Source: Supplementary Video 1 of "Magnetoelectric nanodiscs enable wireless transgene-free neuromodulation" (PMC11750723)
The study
The authors make magnetoelectric nanodiscs (MENDs; Fe3O4–CoFe2O4–BaTiO3, about 250 nm wide), designed to turn a magnetic field into an electric potential, and test what they do to neurons in culture and in mice.

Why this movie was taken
It is part of the first tests in culture. Primary hippocampal neurons from newborn rats express the calcium sensor GCaMP6s (green, brighter when calcium rises; neuronal hSyn promoter) and carry MENDs on their surfaces. They receive 10 s pulses of a combined field: constant 220 mT offset plus alternating 10 mT. The caption gives 150 Hz for the alternating field; the main text cites this video with 1 kHz and also 100–1,000 Hz tests, so the frequency is unsure. Playback is 10× speed; the methods give 1 frame per second for calcium imaging. The file opens with a title card; the last frame is labelled as an overlay of GCaMP6s fluorescence and bright field. Scale and MEND density for this movie are not stated.

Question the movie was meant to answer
Does GCaMP6s fluorescence in MEND-decorated neurons change around the magnetic field pulses and, if so, when and in which cells?

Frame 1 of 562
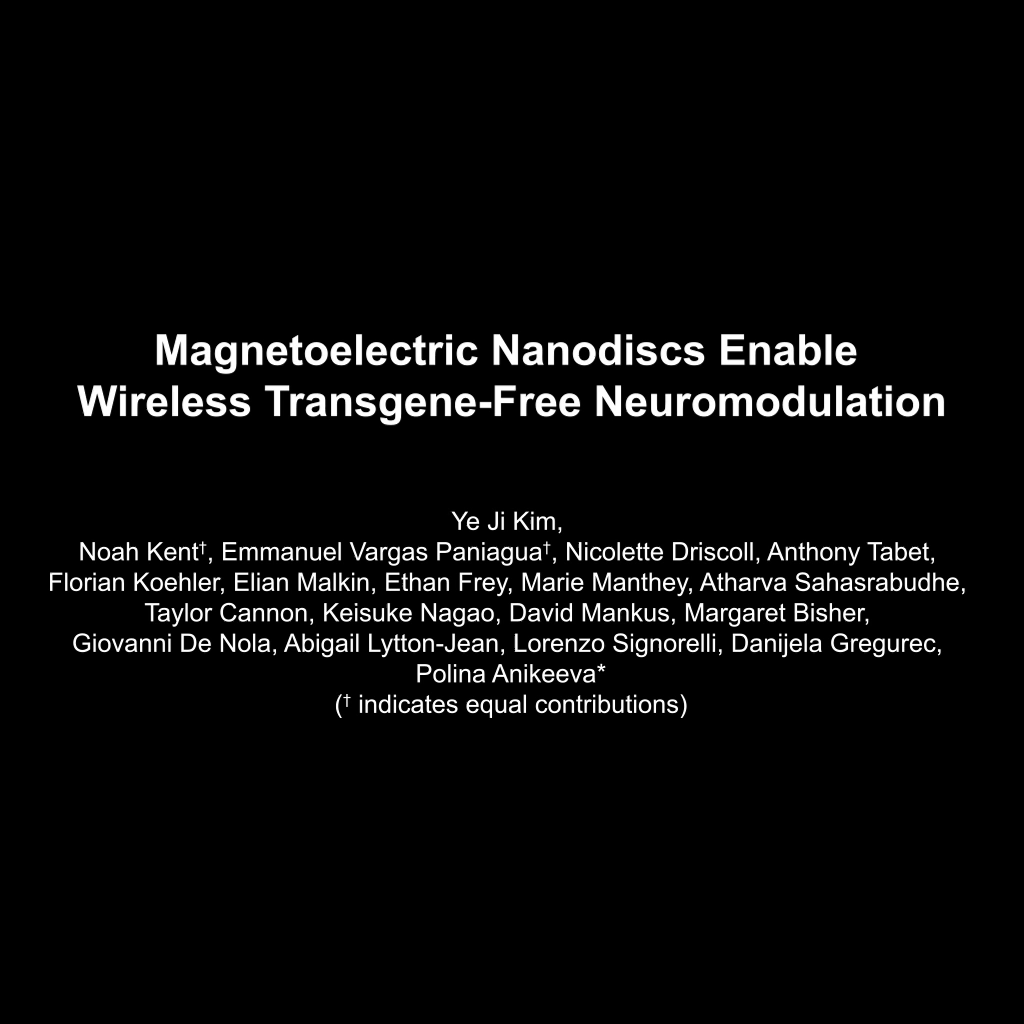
Hippocampal neurons from newborn rats, grown in a dish, hold their membranes at a negative resting potential and rewire into a spontaneously active synaptic network. When a neuron depolarises to threshold, voltage-gated sodium channels fire the spike and voltage-gated calcium channels open, with NMDA receptors adding calcium at active synapses. GCaMP6s binds that calcium and brightens; in other work it rises over some hundreds of milliseconds and decays over a second or more, so it reports bursts better than single spikes. The hSyn promoter limits the reporter to neurons, so any glia present would be silent here.

The nanodiscs sit on the neuronal surface. By design, the magnetic core strains in the field and the piezoelectric barium titanate shell converts strain into a local potential, which might depolarise nearby membrane enough to open sodium channels. The experiment asks whether calcium rises with the 10 s pulses. Spontaneous bursting, synaptic spread from a few driven cells, or mechanical or thermal effects could also produce rises, so timing and repeatability will matter.

The neurons' present state is unknown: this frame is only a title card, with no cells and no baseline. Its title states the authors' conclusion, which the recording has yet to support.

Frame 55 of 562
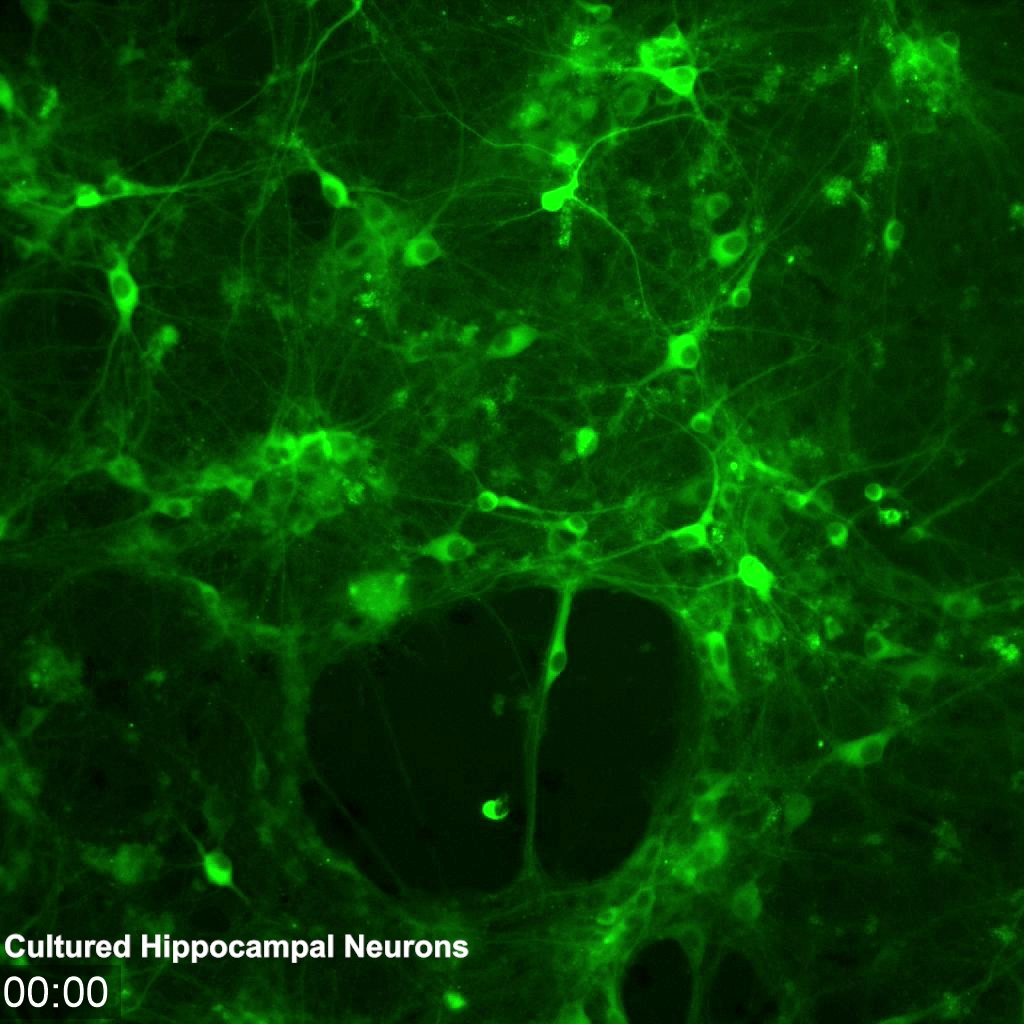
The neurons form a dense, interconnected network at the start of the recording (clock 00:00), with no field marked on the frame. GCaMP6s fills somata and long neurites that meet other cells and run together in bundles. One bundle, carrying a soma, crosses a gap with few cells. Synapses cannot be seen, but these contacts could let activity spread from a few driven cells to many.

Many neurons show a bright rim of cytoplasm around a dim nucleus, as expected because GCaMP6s is largely kept out of the nucleus. A few compact cells glow throughout. They may be strongly expressing, calcium-loaded or unhealthy, since nuclear filling is linked to overexpression or poor health in other work, though rounded, out-of-focus cells can look similar.

Brightness here mixes reporter amount with calcium, so brighter neurons are not necessarily firing. This is a starting reference for each cell, and the nanodiscs cannot be identified, so MEND load cannot be matched to cells.

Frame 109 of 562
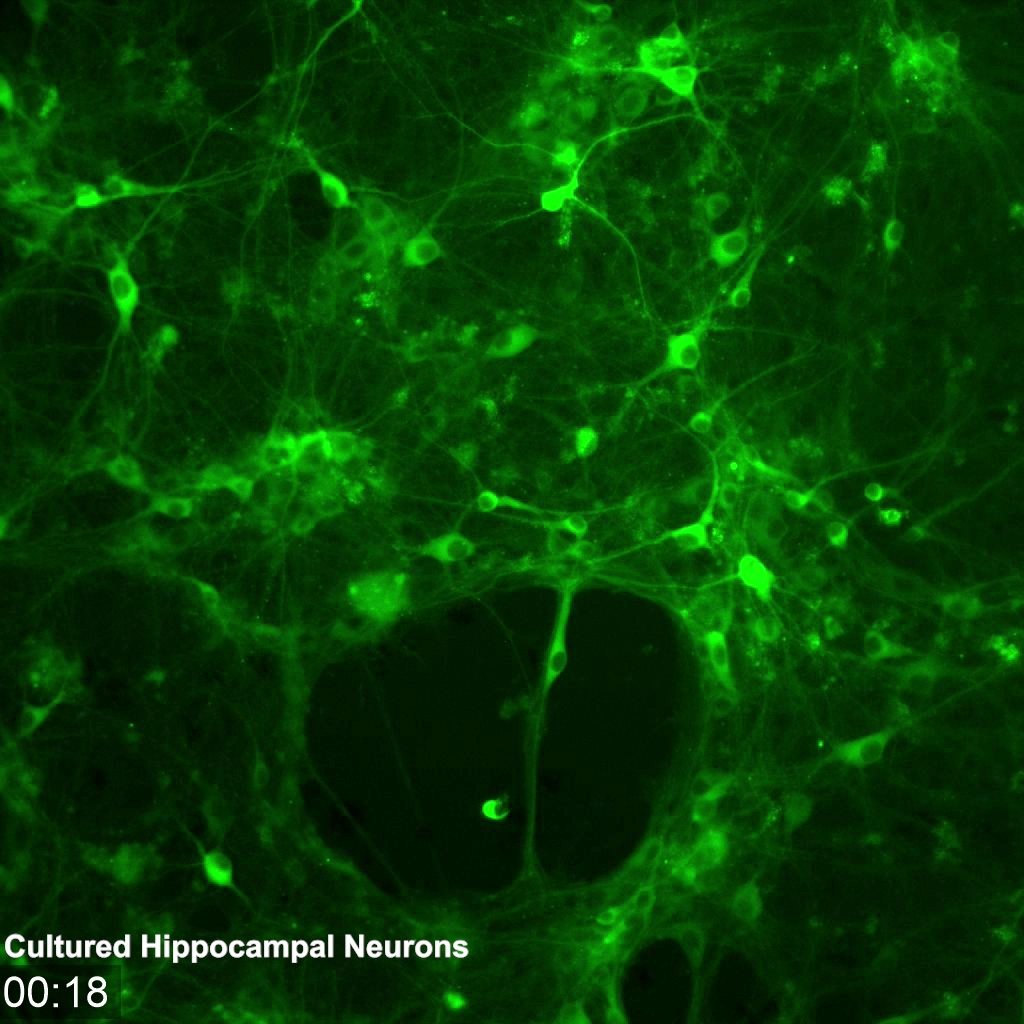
The network stays mostly quiet through these first 18 s, with no field marked on the frames, so this looks like a baseline. Nearly all somata and neurites keep their starting GCaMP6s brightness, including the compact cells that glow throughout. Their steady signal fits high reporter content or chronically raised calcium better than repeated bursting.

One neuron is an exception. At the sparse left side of the culture, beside a speckled cluster, its soma and a short process are clearly brighter by 00:18, while its neighbours barely change. This is probably a spontaneous burst letting calcium in through voltage-gated channels, perhaps triggered by synaptic input. Release from internal stores is also possible.

The rise does not visibly recruit other neurons, so any output it sends has not produced a detectable network burst. Single spikes and brief transients could still be missed. Isolated activity like this, without a marked pulse, is the background any field response must exceed.

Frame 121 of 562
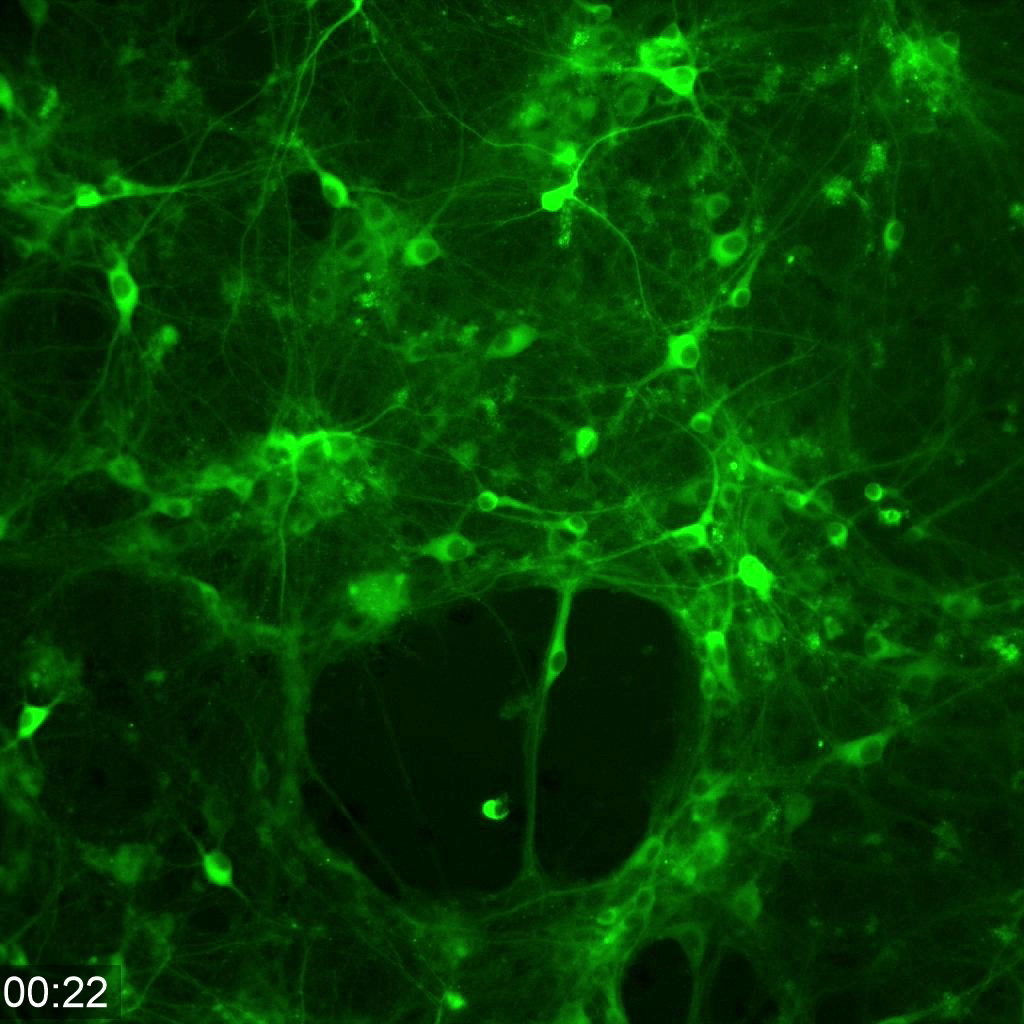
A spread-out subset of the network fires a brief burst that starts by 00:19 and peaks at 00:20, with no field marked on the frames. GCaMP6s brightens in the process descending from the left-hand cell cluster, in neurites and small somata along the gap's right and lower rim, and in scattered fine neurites at the culture's edges, while most large somata, the bundle and the many-branched cells stay at rest. Such near-synchrony probably reflects recurrent glutamate excitation, with spikes and NMDA receptors admitting calcium; in other work, hippocampal cultures burst like this with no stimulus (PMC5808224). Many fine neurites fade by 00:21–00:22, as expected where a high surface-to-volume ratio lets pumps and exchangers clear calcium quickly; the cluster neuron's process fades more slowly.

The neuron beside the speckled cluster rose about a second before the others, keeps brightening to a plateau at 00:20–00:21 and remains bright at 00:22, so its calcium load outlasts the burst. It may have helped ignite the others, but the order alone does not show that. The earlier baseline therefore includes spontaneous population activity, not just isolated cells: a single synchronous rise during a pulse would not by itself show a field effect.

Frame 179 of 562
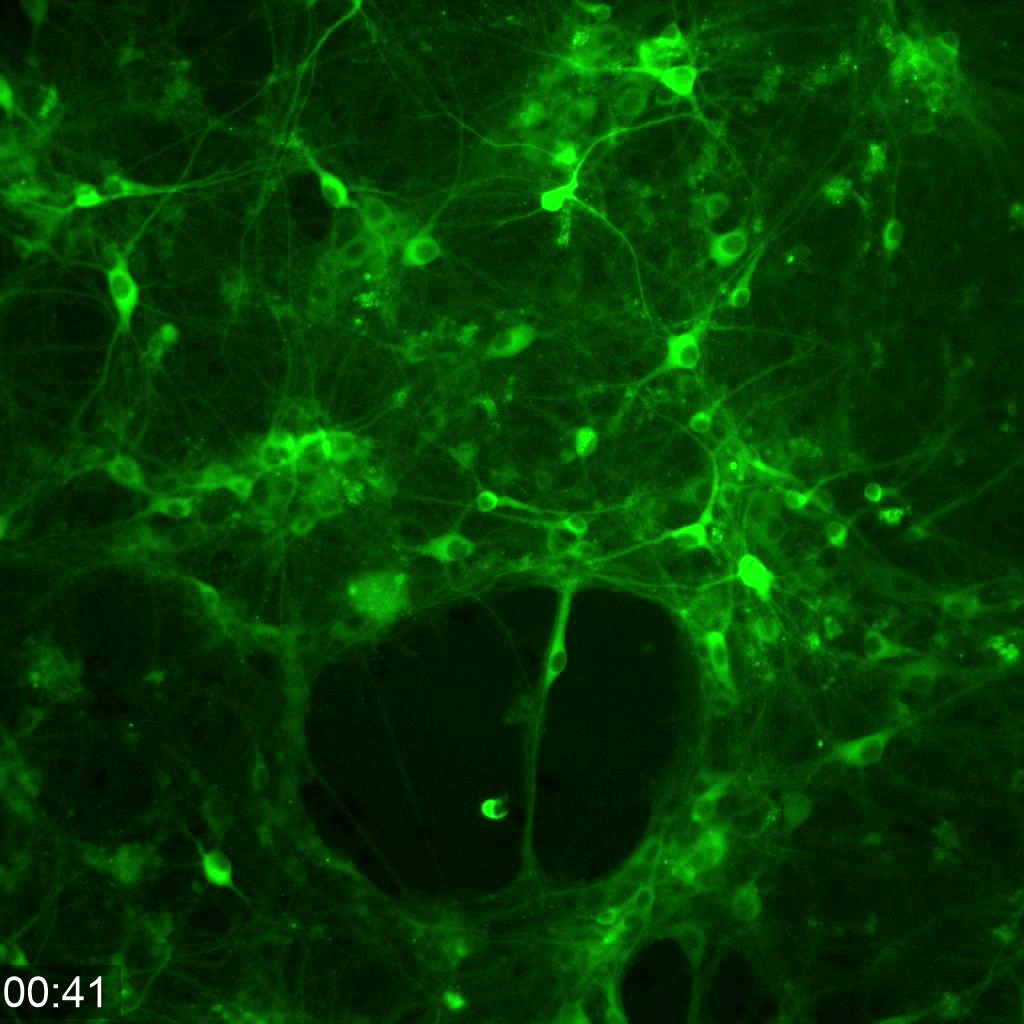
The neurons spend the seconds after the burst clearing calcium, then sit through the whole first marked pulse, 00:30 to 00:40, with no visible response. The neuron beside the speckled cluster recovers slowly: about two-fifths of its extra GCaMP6s signal remains at 00:28, and it reaches its resting level only around 00:35, with the field already on. Its steady return argues against lasting calcium overload: plasma membrane pumps, sodium–calcium exchange and uptake into the ER probably restored low calcium once firing stopped. The process below the left-hand cluster and neurites along the right edge of the gap had recovered by about 00:25.

In every second with the field on, somata, neurites and the bundle crossing the gap show no clear GCaMP6s rise, and none follows at 00:41, just after the label goes. Any nanodisc-generated potential may have stayed below spike threshold, or too few discs may touch these membranes. Synaptic depression left by the burst could also have limited spread. Isolated spikes could be missed, so this pulse gives no support for an immediate response, without excluding a small or delayed one.

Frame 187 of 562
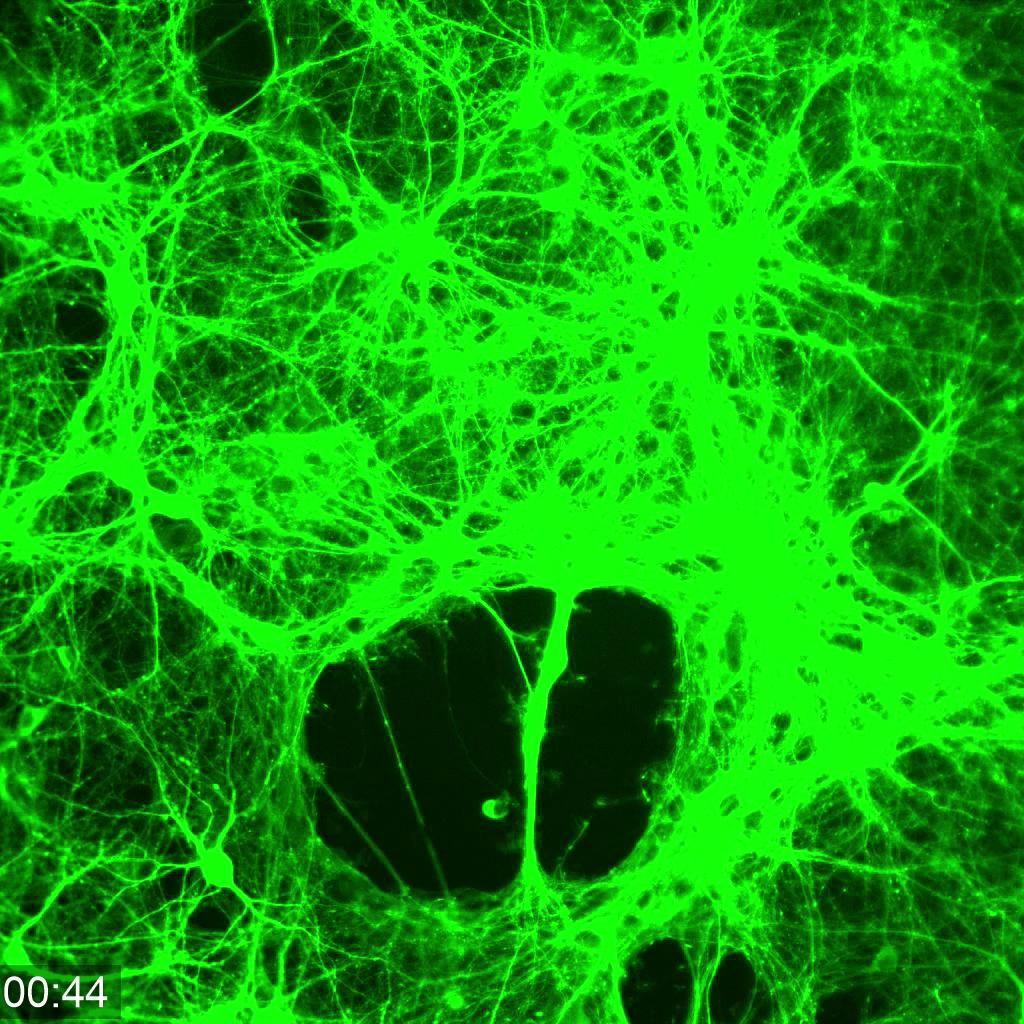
The network erupts into a far larger calcium event than the 00:20 burst, starting about 2 s after the field label has gone. It is already culture-wide at 00:42: GCaMP6s rises over about three-quarters of the field, most strongly in neurons above and beside the gap, in the bundle crossing it and in somata of the left-hand chain. Whole dendritic arbors fill by 00:43, and the signal is still growing at 00:44. One-second sampling therefore cannot say which cells led. Recurrent glutamate excitation probably drives repeated spiking, with NMDA receptors loading calcium faster than pumps clear it. The rounded cell in the gap barely changes, which argues against a general gain in illumination. The signal is saturated, so peak calcium cannot be compared between cells.

The burst is different in membership as well as size. The process below the left-hand cluster, so bright at 00:20, does not stand out here, while large somata and arbors that stayed at rest then now fire.

The last note's quiet pulse may therefore have had a delayed response, about 12 s after onset. Slowly accumulating depolarisation or an effect of field offset could explain the lag, but so could a spontaneous burst. Only repetition after later pulses can separate these.

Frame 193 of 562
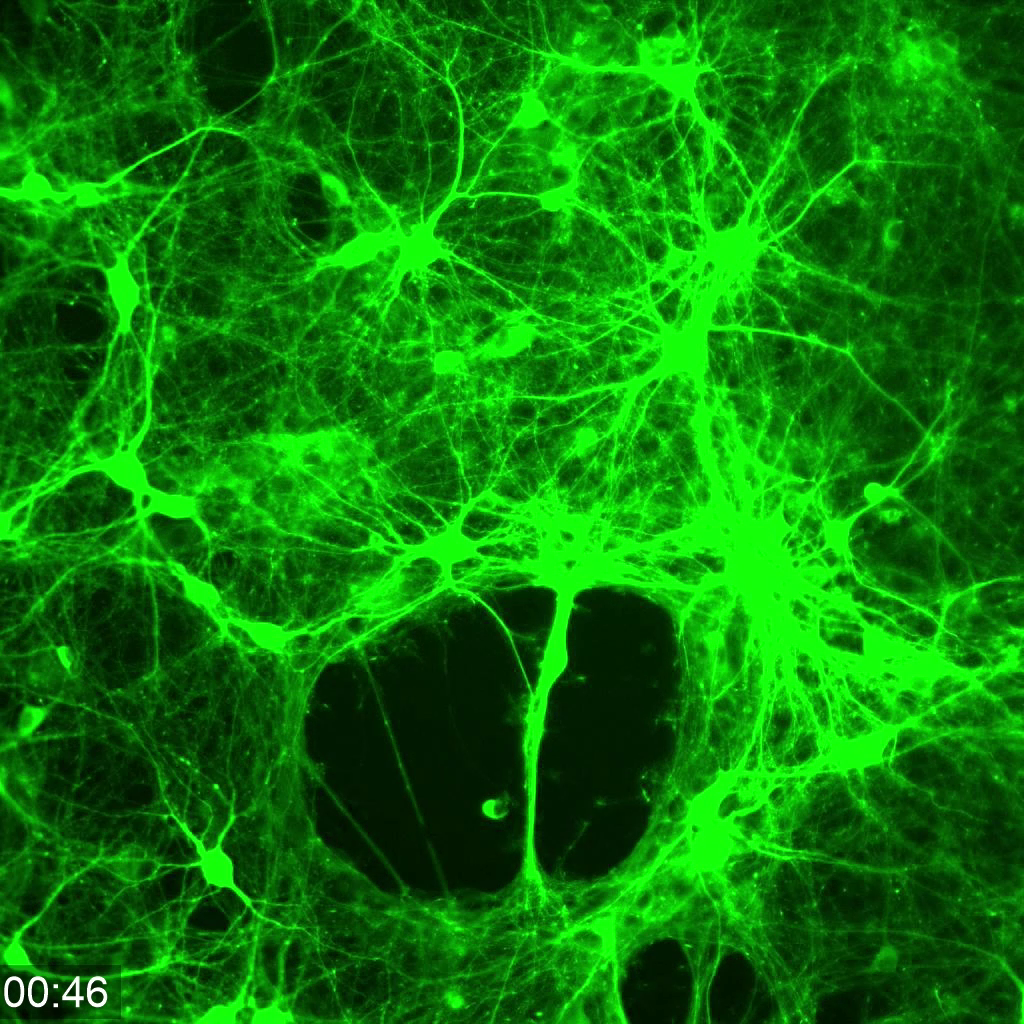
The network burst is ending, and neurons are now clearing calcium faster than it enters. Growth stops around 00:44, GCaMP6s dims at 00:45, and by 00:46 the mesh of fine neurites is thinning across nearly the whole culture, although more than half of the field's extra signal remains. Somata and thick proximal dendrites stay bright, so individual neurons stand out again, including the chain along the left edge and the soma in the bundle crossing the gap. Larger compartments have less membrane per volume for pumps and exchangers, and probably took in more calcium. Their signal is still saturated, so they may already be falling unseen.

The synchronised decline suggests that firing stopped together, probably through vesicle depletion, calcium-activated potassium currents or GABAergic inhibition; GCaMP6s's slow decay means it ended somewhat before the fading. No field label is present, so recovery shows the cells handling calcium well but does not tell whether the earlier pulse triggered the burst.

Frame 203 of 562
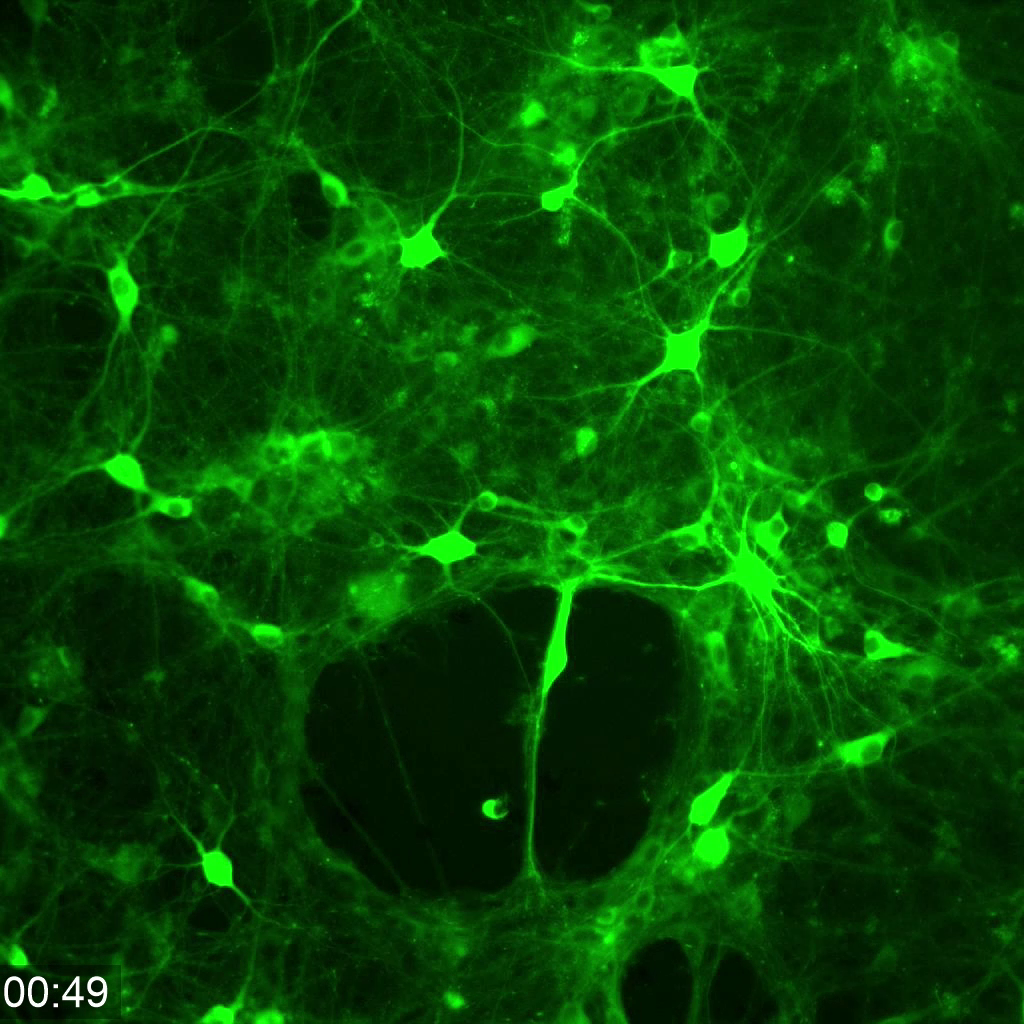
The neurons keep clearing the burst's calcium, and no new firing interrupts the decline between 00:46 and 00:49. Fine neurites fade first, then the dense dendritic arbors beside the gap thin to a few bright branches, while many somata stay bright. Several cells, including some in the left-hand chain and along the gap's upper edge, again show a dim nucleus inside a bright rim, so their signal has come off saturation, confirming the somatic fall suspected earlier.

Recovery is uneven: the many-branched neuron beside the gap and the soma in the bundle are still saturated. They may have fired longer, taken in more calcium or simply carry more GCaMP6s. In other neurons, mitochondria absorb calcium during heavy firing and release it slowly, which could prolong these tails.

The rounded cell in the gap stays steady, so this is not a general dimming. The cells are recovering without lasting overload so far, and with no field marked, the burst's trigger remains unresolved.

